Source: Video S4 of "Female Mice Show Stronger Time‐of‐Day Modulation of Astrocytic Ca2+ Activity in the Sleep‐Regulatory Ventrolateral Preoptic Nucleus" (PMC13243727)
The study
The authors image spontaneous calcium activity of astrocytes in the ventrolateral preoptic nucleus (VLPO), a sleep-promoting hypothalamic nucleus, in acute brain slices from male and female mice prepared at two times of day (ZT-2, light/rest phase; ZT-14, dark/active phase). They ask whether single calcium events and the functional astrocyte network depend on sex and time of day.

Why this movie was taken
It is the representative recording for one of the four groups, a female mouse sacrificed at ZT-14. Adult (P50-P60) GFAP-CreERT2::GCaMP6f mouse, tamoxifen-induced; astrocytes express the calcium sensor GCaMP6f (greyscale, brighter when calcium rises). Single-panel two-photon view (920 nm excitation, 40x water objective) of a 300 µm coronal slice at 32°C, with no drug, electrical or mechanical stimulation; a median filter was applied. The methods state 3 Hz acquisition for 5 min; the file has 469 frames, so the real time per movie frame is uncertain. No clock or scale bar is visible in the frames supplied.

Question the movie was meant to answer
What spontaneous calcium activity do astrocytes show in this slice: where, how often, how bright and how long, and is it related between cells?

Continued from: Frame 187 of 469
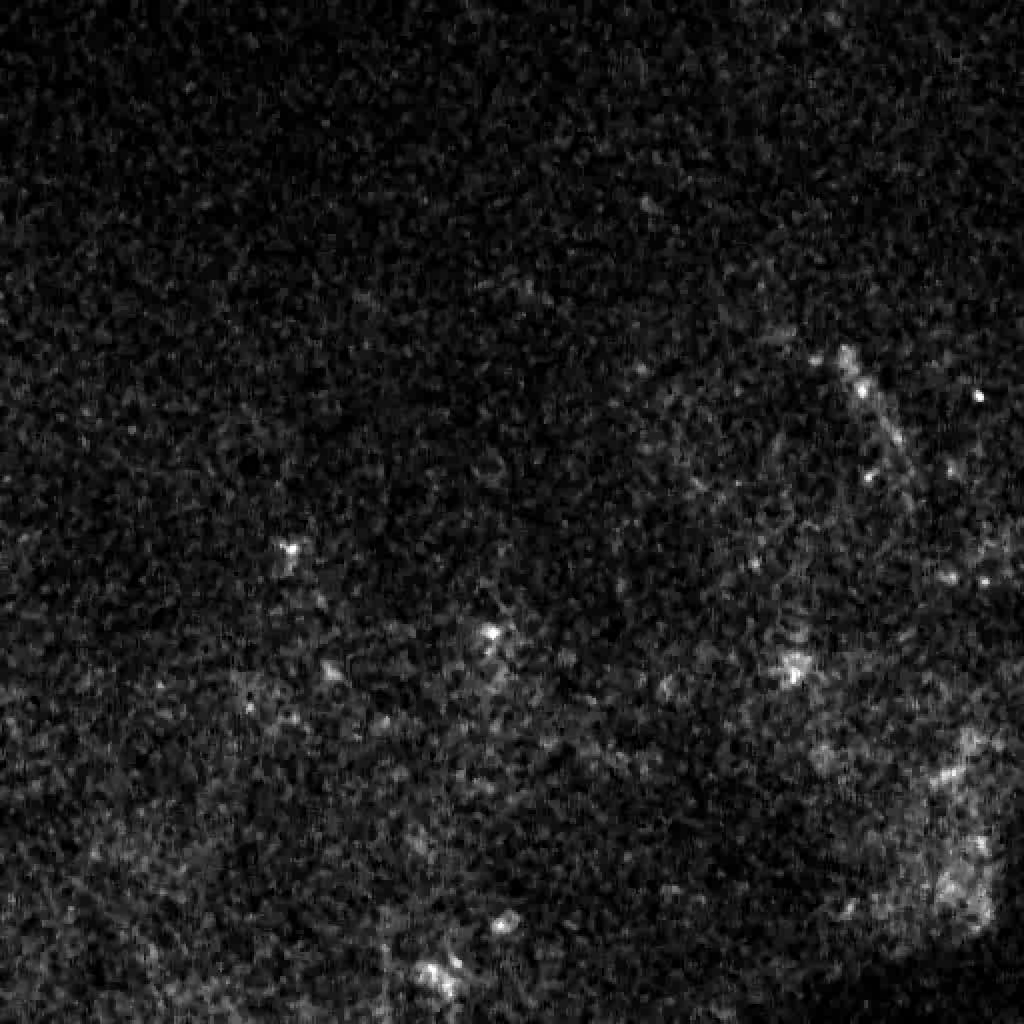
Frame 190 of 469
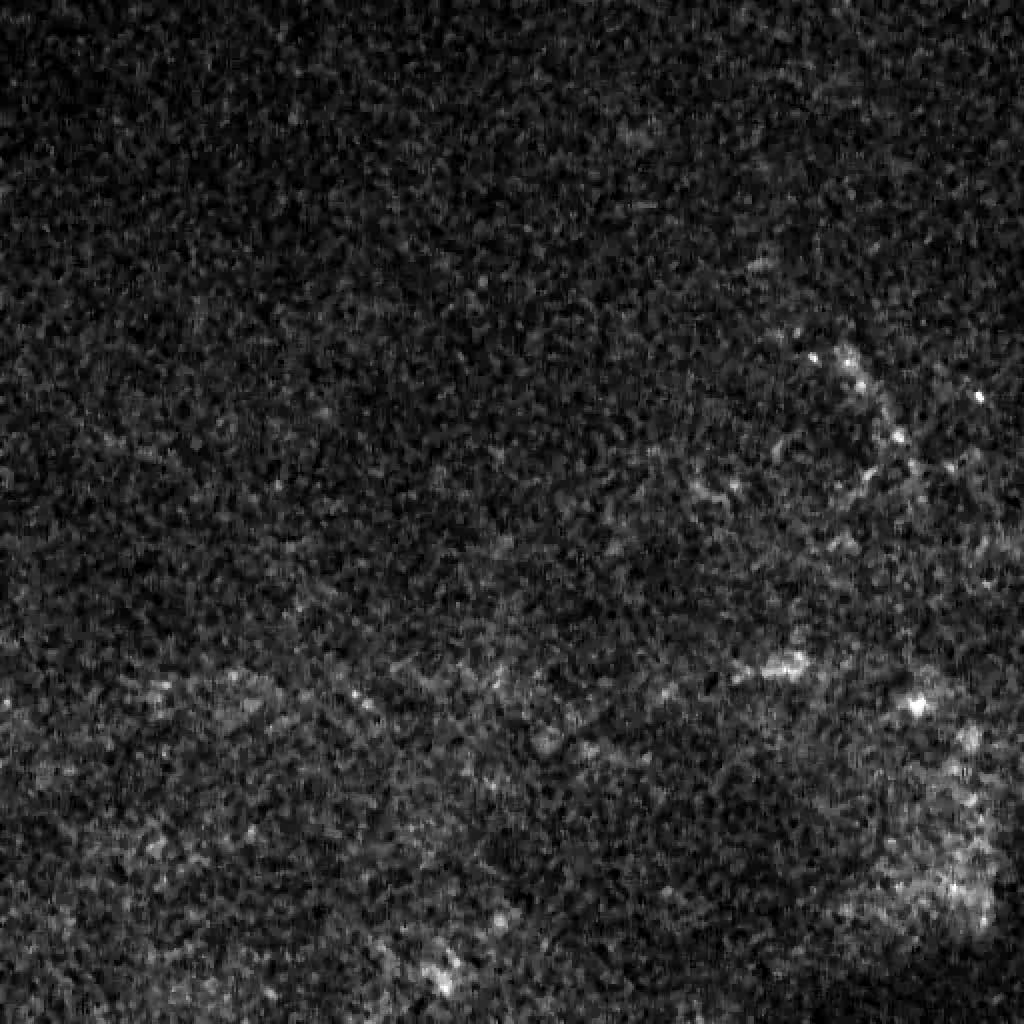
The astrocyte near the diffuse territory prolongs its release by redistributing calcium within its arbor. The branched hub no longer shrinks toward rest: its compact signal stretches sideways at frame 188 and persists as an elongated, process-like profile through 190. Diffusion or fresh store release along a branch could do this, so clearance was less complete than the earlier decay suggested.

Between the hub and the territory, a new site appears at 188, weakens slightly at 189 and is brightest at 190, while a neighbour at the territory's edge peaks at 189 and then dims. Shared input or local recruitment is plausible, but these staggered peaks have no continuous front and do not establish a travelling wave.

Elsewhere, brief events end: the distant neuropil site is lost by 188, and the compact central site becomes diffuse, then fades by 189. The margin astrocyte's side arm declines slowly from its peak at 186–187, consistent with clearance in a larger process, and its soma remains quiet. A side branch of the beaded process looks slightly clearer, but the change is no larger than the noise.

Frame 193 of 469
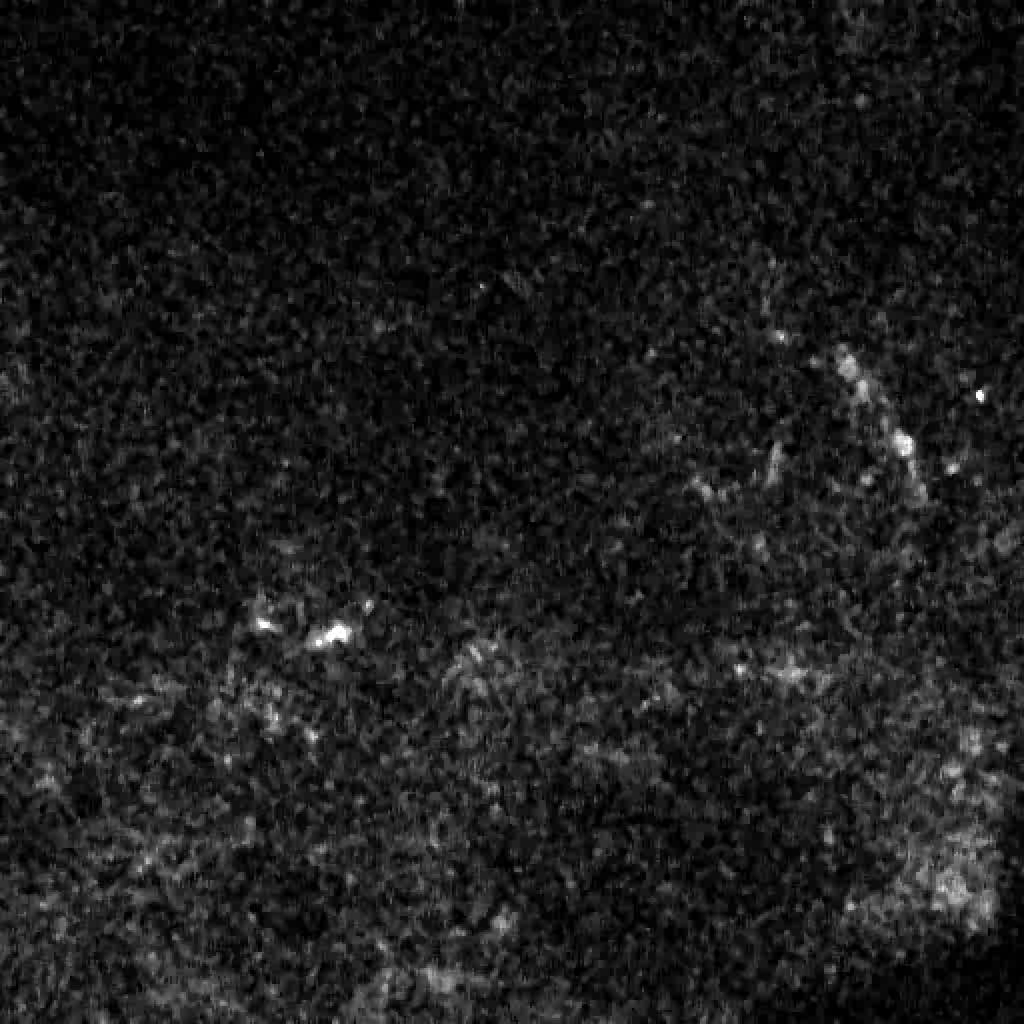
Astrocytes far from the beaded branch start a new calcium episode as the response near the diffuse territory winds down. Two small neuropil spots brighten at frame 191 and give way at 192 to a weaker, diffuse patch. A short process beyond them then lights up sharply, already intense in its first frame; by 193 it is thicker and a separate site beside it has joined. The surrounding neuropil is darker by then, so this is a local rise. The order fits store release recruited among branches of one arbor or coupled cells, but the dark gaps leave shared input or coincidence possible.

Near the territory, the newest site spreads into a branch at 191, weakens at 192 and is essentially gone by 193, while the hub's elongated signal splits into weaker parts, consistent with clearance. The margin astrocyte's side arm also fades to a diffuse remnant.

The beaded process brightens at its lower end and along a thin extension by 193, while its upper beads and a fixed spot nearby show no matching rise and the tissue does not slip. A local calcium rise therefore explains this better than a focus shift, though a tilt in focus is not excluded.

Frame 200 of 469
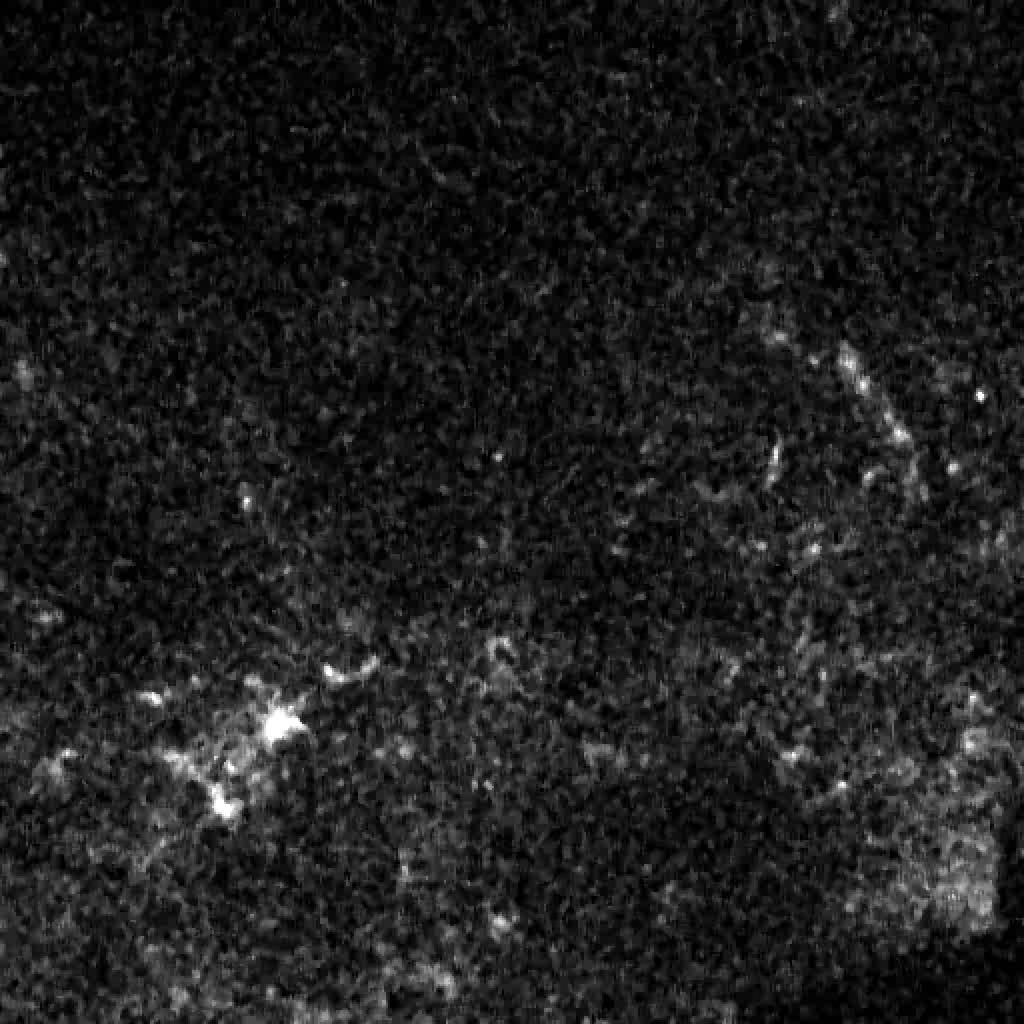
An astrocyte arbor in the neuropil far from the beaded branch now produces the most extensive calcium event so far. The paired processes that opened this episode stay active at frame 194, thin at 195 and are lost by 197. Meanwhile, weak signal just below them, present since 193, gives way by 196–197 to a compact site and a separate patch. Over 198–199 these join through an arc of fine branches, and by 200 the hub is at its brightest, with a second strong node and a partly filled space between them. The hub sits where the branched patch was bright at 136 and the rounded profile flared near 162, so the same arbor has probably fired before.

This slower build-up, over about three frames, fits weak branch activity recruiting IP3-sensitive stores until release regenerates across much of one arbor. The hub may be a soma or branch point, and the mesh may wrap unlabelled cell bodies.

Detached sites on both sides appear around 198–199 and persist, so activity widens outward; these could be out-of-plane branches or coupled neighbours, or shared input could drive them. The diffuse territory, beaded process and a short process beside it largely persist, so the surge is local.

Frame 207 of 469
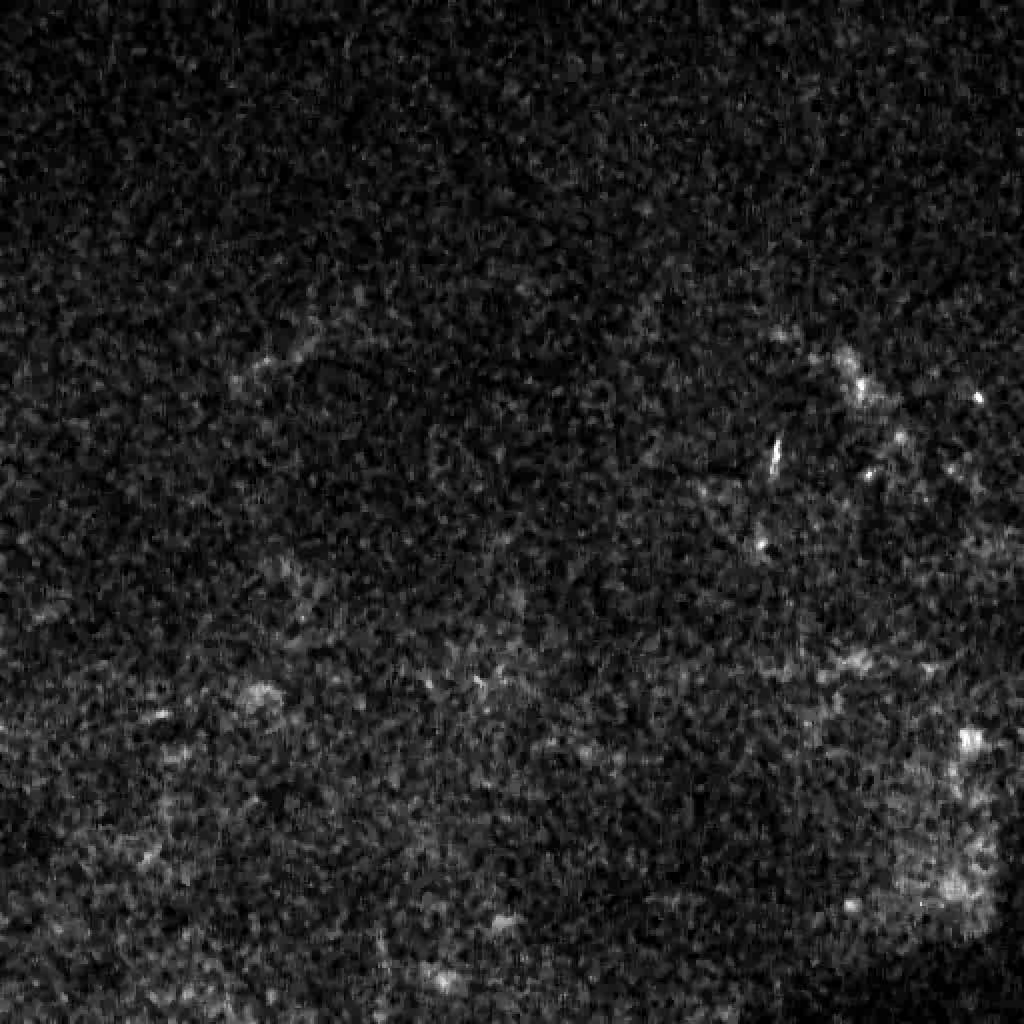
The astrocyte arbor ends its large event, clearing calcium in stages. The fine mesh between the nodes thins first over frames 201–202, while the hub narrows into crossed arms. By 203 only weak remnants remain, and by 205 the arms are gone. Thin processes, with their high surface-to-volume ratio, probably clear faster than the hub, helped by SERCA and membrane pumps. The crossed arms make a branch point likelier than a soma, although a faint rounded profile beside them at 207 could be a cell body.

As the arbor peaks, the thin process toward the dimmer tissue goes from a spot at 200 to a sharp line at 201–202, then nearly vanishes by 203. Paired central neuropil sites brighten with it and fade slightly later. Coupling or shared input would fit, but this process also fired at 11–14, 44–47 and 112–114 without such a surge, so coincidence is as likely, and no signal bridges the gaps.

Activity then returns at the edge of the diffuse territory, where the compact site that was bright at 58–76 lights up again from about 204, is strong at 205–206 and slightly weaker by 207. The short neighbour of the beaded process brightens while a fixed spot nearby holds steady, so a local change is likelier than a focus shift.

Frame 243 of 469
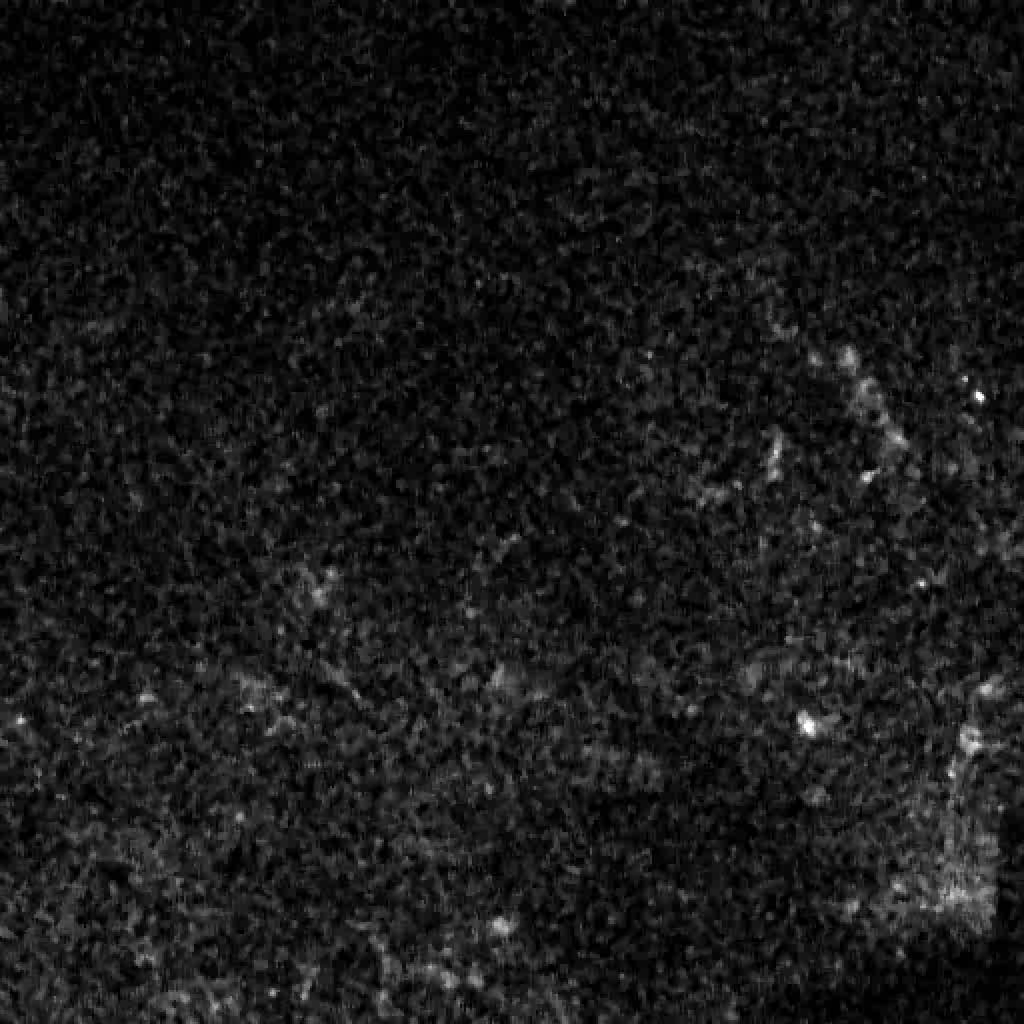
The astrocyte at the upper edge of the diffuse territory carries the longest strong response of this interval. Its compact site, already active by frame 204, stays near its brightest with only small dips until 231, then falls within two frames, flickers back around 238–240 and is an outline with a process toward the territory by 243. It is the place that responded at 58–76, and again the signal lasts about twenty frames or more. Sustained or repeated store release in a soma or branch hub would fit; the rounded shape might mean a soma, but is not proof. A small neighbour brightens at 237 as the main site dims, perhaps local recruitment.

Nearby, a patch active at 219 gives way to a branched site at 225–226, and a compact site lights up close by at 243, suggesting repeated release within one arbor.

The margin astrocyte shows both outcomes of a branch signal. Its outer arm fires alone at 218–220; its inner arm then lights up at 228–230 and the hub follows weakly at 230–233, with the side arm making a bracket shape. Distant neuropil sites flash at 219 and 231–235, including the thin process toward the dimmer tissue; shared input or chance could explain the overlap.

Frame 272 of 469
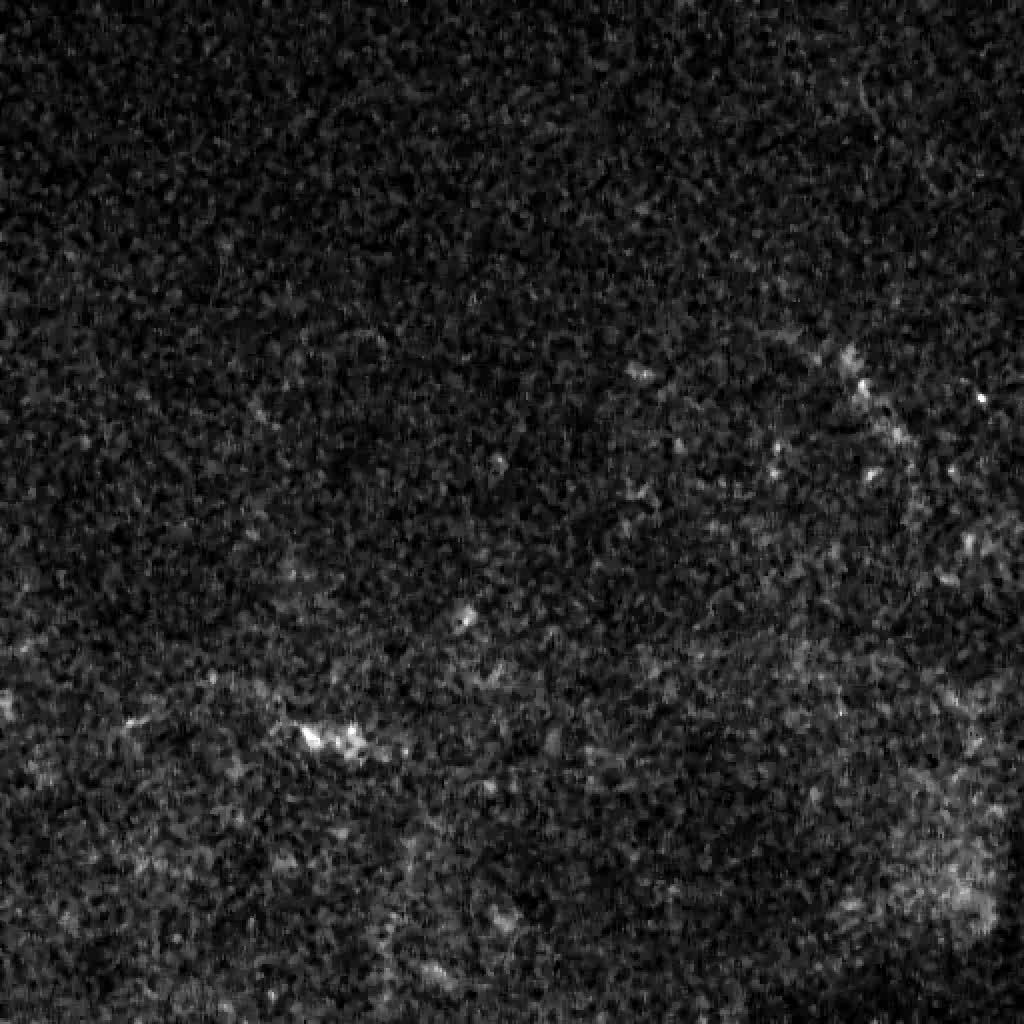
The branched astrocyte at the outer margin of the neuropil carries the main activity now, as the long response by the diffuse territory subsides. Its inner arm lights up at frames 249–251 and the hub barely responds. The outer arm then brightens at 254–257, and from 255 the hub joins and stays active, swelling to a compact triangle at 262–266 before a rapid fall by 268. A first branch signal that fails and a second that reaches the probable soma fit summation of local release toward a threshold, although stronger input the second time could do the same.

Beside the diffuse territory, the upper-edge site flares again at about 244–246 and decays to weak, shifting remnants. Elsewhere in the neuropil, angled processes flare at 262; at 266–268 the recurrent thin process toward the dimmer tissue fires as one of their arms remains active. By 272 both are lost and an intense cluster with fine arms appears nearby. Sequential recruitment is plausible, but no signal crosses the gaps.

The beaded process is bright at its lower end at about 243–256 without a matching rise in its upper beads, which suggests local calcium within it. A small site near it persists from 253 to 272, too steadily for a brief microdomain transient.

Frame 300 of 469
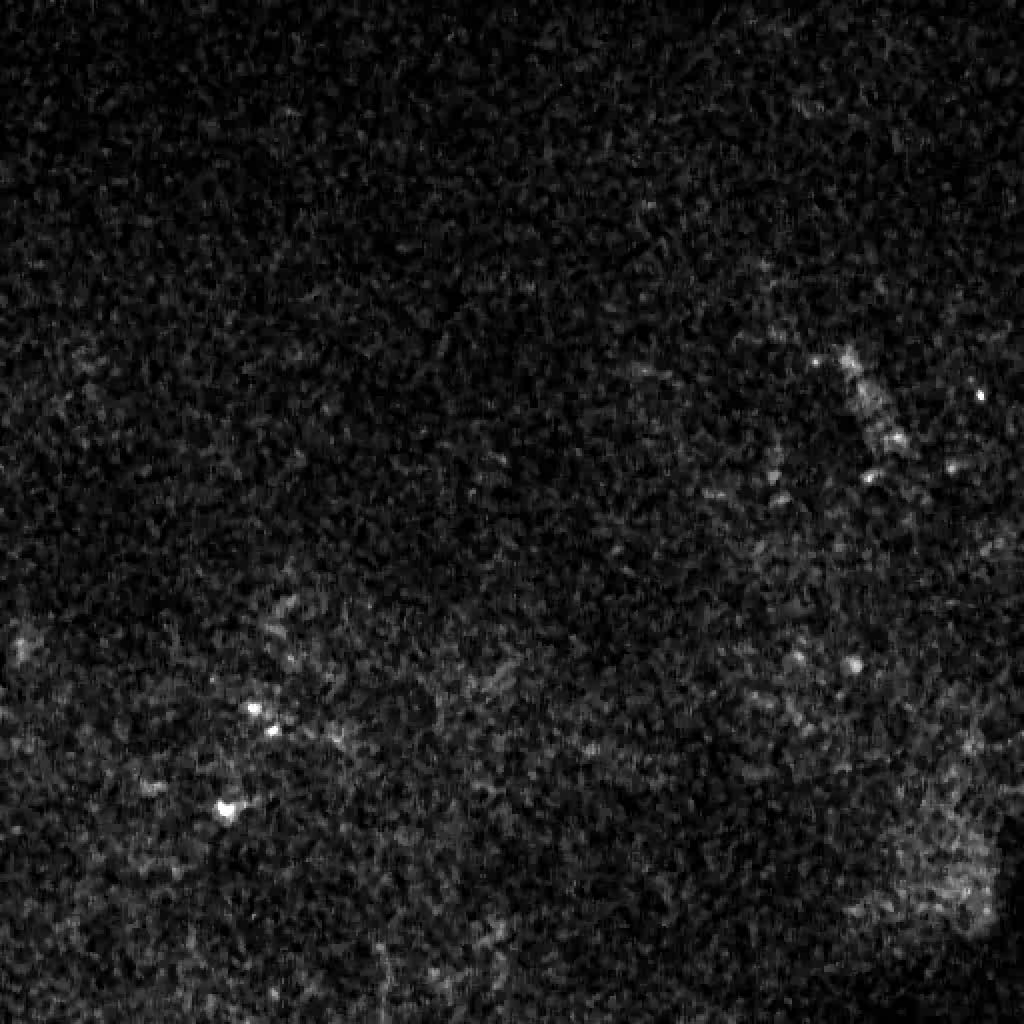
The branched astrocyte at the outer margin fires again, and consecutive frames show calcium passing from a process into the probable soma. The outer arm lights up at frame 281, with the hub and inner arm dark. The hub begins at 282 and is full at 283, and the inner arm follows at 284–285, giving a thick, three-armed profile by 286. By 288–289 all are dim; the inner arm then relights at 290–293, with the adjoining hub only partly involved, and is gone by 295. Advance along one cell over about three frames fits regenerative release from IP3-sensitive stores, and the second burst shows that one arm can fire again within a few frames. The strength is comparable to the events at 139 and 166.

The cluster seen at 272 dims at 277, is bright and broader at 281, then fades by 286, consistent with renewed release from the same arbor. A site toward the dimmer tissue lights up at 290–291 and shrinks by 295; three compact sites follow at 300, at or beside the nodes of the arbor that surged at 200.

Below the beaded branch, a short process at 277–279 becomes a longer, branched line at 281 and is lost by 283, as expected of a process transient. The diffuse territory largely persists, so the surge is local.

